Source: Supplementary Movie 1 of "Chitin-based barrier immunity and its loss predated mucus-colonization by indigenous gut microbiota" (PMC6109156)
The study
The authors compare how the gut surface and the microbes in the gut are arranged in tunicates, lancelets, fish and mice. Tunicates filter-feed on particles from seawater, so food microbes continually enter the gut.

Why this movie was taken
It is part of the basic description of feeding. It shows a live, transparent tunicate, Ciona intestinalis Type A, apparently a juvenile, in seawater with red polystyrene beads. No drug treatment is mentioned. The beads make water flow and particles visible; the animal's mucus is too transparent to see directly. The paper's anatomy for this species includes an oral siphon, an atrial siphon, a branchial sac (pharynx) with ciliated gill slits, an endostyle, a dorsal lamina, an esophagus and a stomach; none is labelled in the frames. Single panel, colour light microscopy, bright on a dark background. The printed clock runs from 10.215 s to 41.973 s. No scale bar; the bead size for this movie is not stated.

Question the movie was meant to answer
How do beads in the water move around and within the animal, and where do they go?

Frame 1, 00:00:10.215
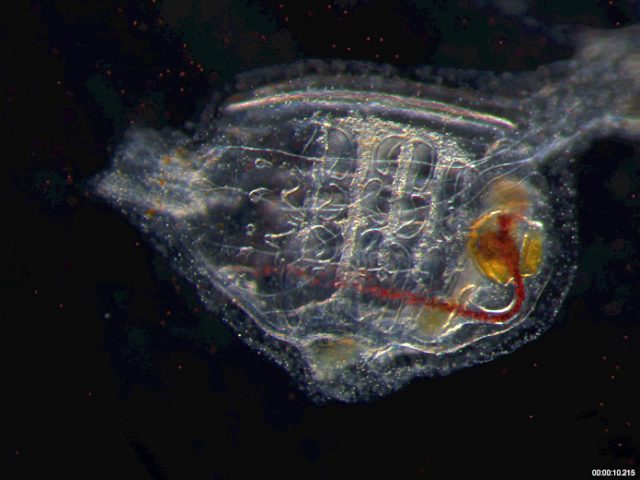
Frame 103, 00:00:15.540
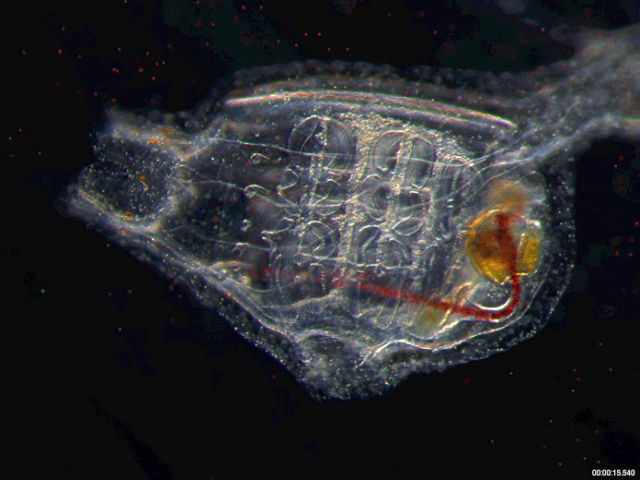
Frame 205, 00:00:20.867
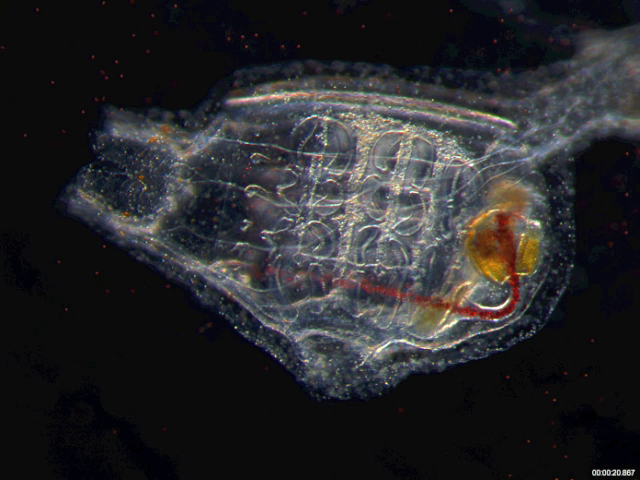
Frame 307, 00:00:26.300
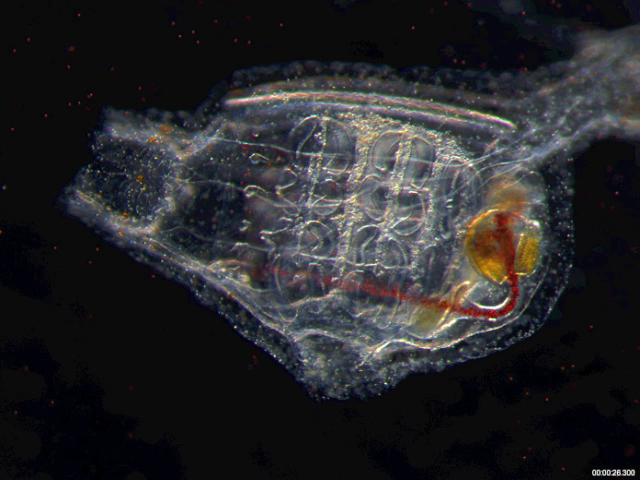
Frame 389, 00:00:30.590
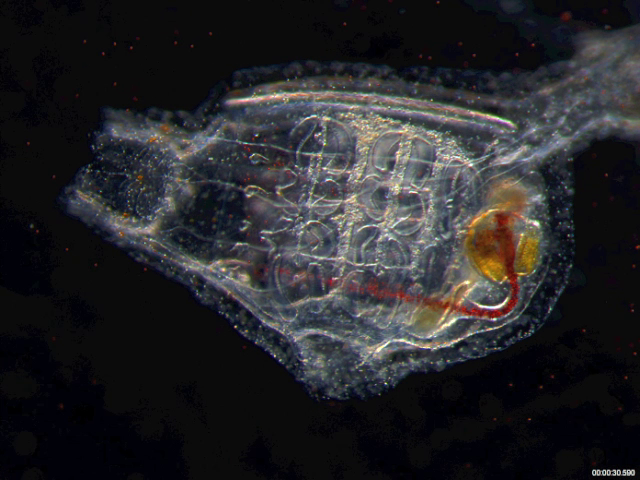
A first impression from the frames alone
The granules thought to be blood cells seem to stay put while the heart beats. Seen: the granular pattern in the bars looks coarsely the same throughout each recording, and was stable enough between recordings to help identify the animal, while the heart beats about every 0.7-0.8 s. Established: circulating hemocytes would be expected to shift with blood flow. Inference: many granules may be sessile blood cells, storage or pigment cells, or vessel-wall cells, or flow in these bars may be very weak at this stage. This questions the notes' identification. Individual granules cannot be followed in the contact sheets.

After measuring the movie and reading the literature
Gill-bar granules stay put while particles stream past
In one live juvenile sea squirt, most granules packed in the gill bars stay in place for seconds of heartbeat, while a few single particles, probably blood cells, run along the same bars from belly side to back, and the two followed closely moved in step with the heart.

Two limits come first. The granules were never stained, so their identity is untested. And the granules I scored were picked from a time-median image, which favours still objects, so "most stay" is shown but the exact fraction is not.

The bars between an ascidian's gill slits carry blood (established). In this juvenile Ciona they are crowded with refractile yellow-white granules, and the first reader noticed that the pattern seemed fixed while the heart beat. That is right. Unselected kymographs along the bars show unbroken horizontal lines through the close-up clip. In four of four bars, essentially all scored granules kept their own pattern over about 8 s, against 1-15% for mismatched ones. The heart beats at 1.42 Hz, yet the bars move at most 0.08 px along their length at that rate, even before registration, and a 0.3 px test motion was recovered.

The suggestion that flow may be very weak does not hold in general. Removing the still background reveals single particles running down the same bars. A strict tracker found 17 track pieces in four of five bars, all ventral to dorsal, with none in reversed or shuffled controls; median speed was 45 px/s. The fifth bar gave none. Two of two particles followed stepwise surged with the heartbeat. Tracks were never red-dominant (16 of 16), unlike beads. In the low-magnification clips, moving particles outline a ventral vessel, a front ring, the bars and a dorsal area. Blood cells are the best reading, by inference; mucus-borne particles share the direction but not the colour, timing or route.

Some measures did not help. Local correlation was no better in bars than in a slit control, ciliary waves swamped two motion measures, and matching granules between recordings succeeded in only four of six tests, so the claim of stability between recordings is not shown.

So the reader's refutation condition, streaming with each beat, is met for a minority and not for the majority. Resident hemocytes are about an even bet for the still granules; wall, storage or pigment cells remain possible.

The source paper does not discuss this; Fig. 1 and Supplementary Fig. 2 show the bands unlabelled. The parts are known: tracked blood cells in Corella transverse vessels and the Ciona route, lymph nodes in adult Ciona transverse vessels, hemocytes in the juvenile pharynx. What is left is a live side-by-side view in one animal. The lancelet movie cannot test it. Hemocyte staining, or a recording across a heart reversal, would decide.

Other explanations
1. Flow in the bars is very weak (the first reader's alternative). Contradicted in 4 of 5 bars by particles at a median of 45 px/s. In the fifth (bar 180) no track passed the cut and only short streaks are visible, so sparse or weak flow there is not excluded. About 3% as a general explanation.

2. The moving dots are beads or food on the mucus. This is the serious rival on direction, since mucus also moves ventral to dorsal. Against: R<=G in 16 of 16 tracks, whereas beads are red (bead tracks were not measured in the same way); heart-locked steps in 2 of 2; confinement to bars and continuation into ventral and front vessels. About 5%.

3. The moving dots are ciliary waves. Strong on slit edges and they spoiled two of my measures, but they repeat in place with regular spacing, whereas bar tracks are single long runs. About 2%.

4. The static granules are epithelial, pigment, storage or vessel-wall cells. Not excluded; about 45%.

5. Registration or compression freezes the granules. Against: raw, unregistered motion along the bars at heart rate is at most 0.08 px, injected motion is recovered, and moving particles survive in the same pixels. About 1%.

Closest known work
Nearest: PMC5160921 (opened), Corella inflata, neutral red staining and frame-by-frame tracking: blood cells flow through transverse vessels, pulsatile near the heart, erratic with wall collisions in small vessels. It recounts Millar's 1953 Ciona route: ventral vessel, parallel transverse vessels, dorsal vessel. Same: moving cells in bars, direction, pulsing. Different: species; cells were identified by motion; no still-versus-moving comparison in the passages read.

PMC8084579 (opened), Ciona: transverse vessels of the adult branchial sac contain lymph nodes with stem-cell niches. Same: resident cells in these vessels. Different: adult, no live flow in the passages read.

PMC10888236 (opened), Ciona: a hemocyte peptide transcript in hemocytes of the two-week juvenile pharynx. Same: place and stage. Different: hybridized tissue, no motion.

PMC5465252 (opened): review; pharynx as a highly vascularized immune organ.

PMC3660217 (not opened): circulating and sessile hemocytes in mosquitoes.

Left as new: only the live, unstained side-by-side view of still granules and moving particles in juvenile Ciona bars, in one animal.

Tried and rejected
The unregistered variance map was dominated by drift of about 4 px and edges. Local correlation maps did not separate bars from a slit control. A general particle tracker caught ciliary waves (79 tracks against 33-61 shuffled). Fixed-velocity energy was ambiguous because off-bar controls were often higher. The direction-gated tracker was used instead: 17 down, 0 up, 0 shuffled; it was not run on off-bar lines. Cross-clip granule matching was mixed, 4 of 6. Not run: picking granules in single frames rather than a median image, measuring bead tracks with the same colour readout, and counting tracks in clips 1 and 3.

